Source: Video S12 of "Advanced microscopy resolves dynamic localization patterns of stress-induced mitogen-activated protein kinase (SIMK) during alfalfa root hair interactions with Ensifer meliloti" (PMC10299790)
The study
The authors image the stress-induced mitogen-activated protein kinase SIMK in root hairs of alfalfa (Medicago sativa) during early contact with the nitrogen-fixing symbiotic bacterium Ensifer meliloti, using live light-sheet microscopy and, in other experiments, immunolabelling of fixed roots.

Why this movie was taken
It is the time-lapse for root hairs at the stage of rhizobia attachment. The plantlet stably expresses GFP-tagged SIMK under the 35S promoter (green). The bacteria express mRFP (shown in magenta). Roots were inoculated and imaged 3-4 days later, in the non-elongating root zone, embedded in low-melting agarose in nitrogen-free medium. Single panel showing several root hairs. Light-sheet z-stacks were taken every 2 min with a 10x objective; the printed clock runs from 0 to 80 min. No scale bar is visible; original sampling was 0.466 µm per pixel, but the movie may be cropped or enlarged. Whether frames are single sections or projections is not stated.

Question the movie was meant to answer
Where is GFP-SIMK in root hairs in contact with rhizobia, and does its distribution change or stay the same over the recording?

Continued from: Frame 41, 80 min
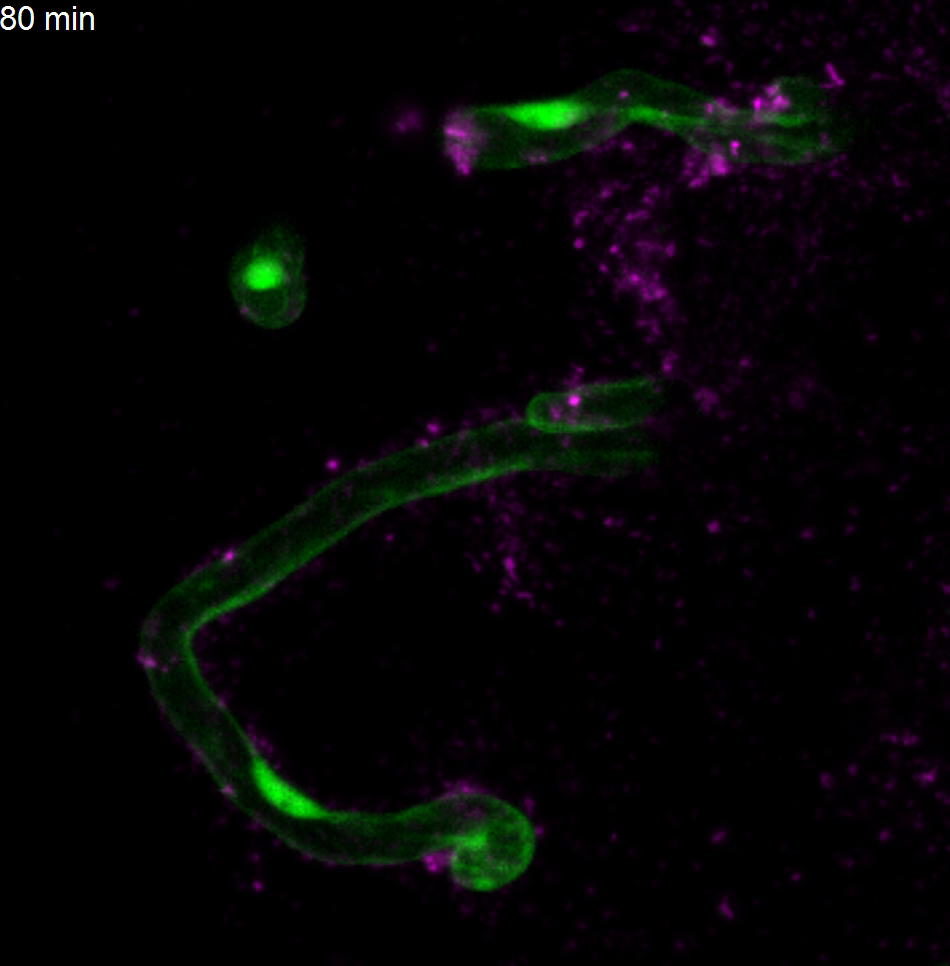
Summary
Root hairs are vacuolated tubular cells whose thin cytoplasm and nucleus are moved by the cytoskeleton, and rhizobia normally enter legumes through curled hairs. The longest hair was already curled at 0 min, with mRFP rhizobia in its concave side and fainter mRFP spots over the curl that stayed fixed. No hair visibly elongated, and no infection thread appeared by 80 min, so the changes were internal. GFP-SIMK marked nuclei, wall-lining cytoplasm and strands throughout. In the curl, the surrounding cytoplasm cleared in the first 4 min, leaving a GFP-SIMK-rich patch beside the bacteria. It changed from compact (10-20 min) to hooked (40 min), star-shaped (42-44 min) and looser (80 min), probably as cytoplasm streamed around vacuole lobes. A strand joined it to the nucleus from about 46 to 52 min, then was lost. The curled hair's nucleus retreated from the tip in bouts, by about one nuclear length in all, until about 54 min; from about 62 min it regained half of that distance. In the hair with rhizobia on its tip, the probable nucleus lay behind the bacteria at 20 min, retreated by 40 min, paused, and retreated again by 80 min.

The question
The movie answers this partly. GFP-SIMK is nuclear and cytoplasmic in hairs touching rhizobia, and this overall distribution is stable: nuclei stay bright at 0, 20, 40, 60 and 80 min, although the display is partly saturated there. In a companion intensity profile of the same curled hair, covering about the first 50 min, nucleus and patch both persist as strong peaks. Local distribution does change. The curled hair keeps a variable pool beside its bacteria in all five frames, whereas the hair with rhizobia on its tip loses its bright signal there between 20 and 40 min as the nucleus withdraws. The movie cannot separate kinase recruitment from bulk cytoplasm, because there is no free-GFP or cytoplasmic reference. It also lacks an uninoculated control, shows few hairs, uses 35S expression and does not report kinase activity. Nor can it say whether the faint mRFP spots over the curl are on it or inside it.

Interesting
First, the curled hair keeps cytoplasm beside its bacteria while its nucleus moves away and partly returns. Tip cytoplasm and nuclear position may be controlled separately. I am confident of the movements but not of the mechanism; nuclear and actin markers, with mild actin or microtubule inhibitors, would test it.

Second, a contact in a curl retains a GFP-SIMK-rich pool when the nucleus is elsewhere, but contact on an uncurled tip does not; the bright signal there was probably the nucleus itself. Enclosed bacteria might sustain a polarised cytoplasm. In a companion recording, a hair that appears to enclose a bacterial pocket keeps a bright, almost unmoving GFP-SIMK signal around it for 118 min, which fits this idea. Confidence is low, with one hair of each kind; compare many hairs using a GFP-SIMK to free-mCherry ratio, and include Nod-factor-deficient rhizobia.

Third, the probable nucleus of the short hair changes from a crescent (0 min) to a rounded body (80 min), shortening by about a third, mostly between 8 and 24 min, while its width hardly changes. A vacuole may have stopped pressing on it, or it may have rotated; the shape change is clear, its cause is not. Higher-resolution stacks with nuclear-envelope and tonoplast markers would distinguish these.

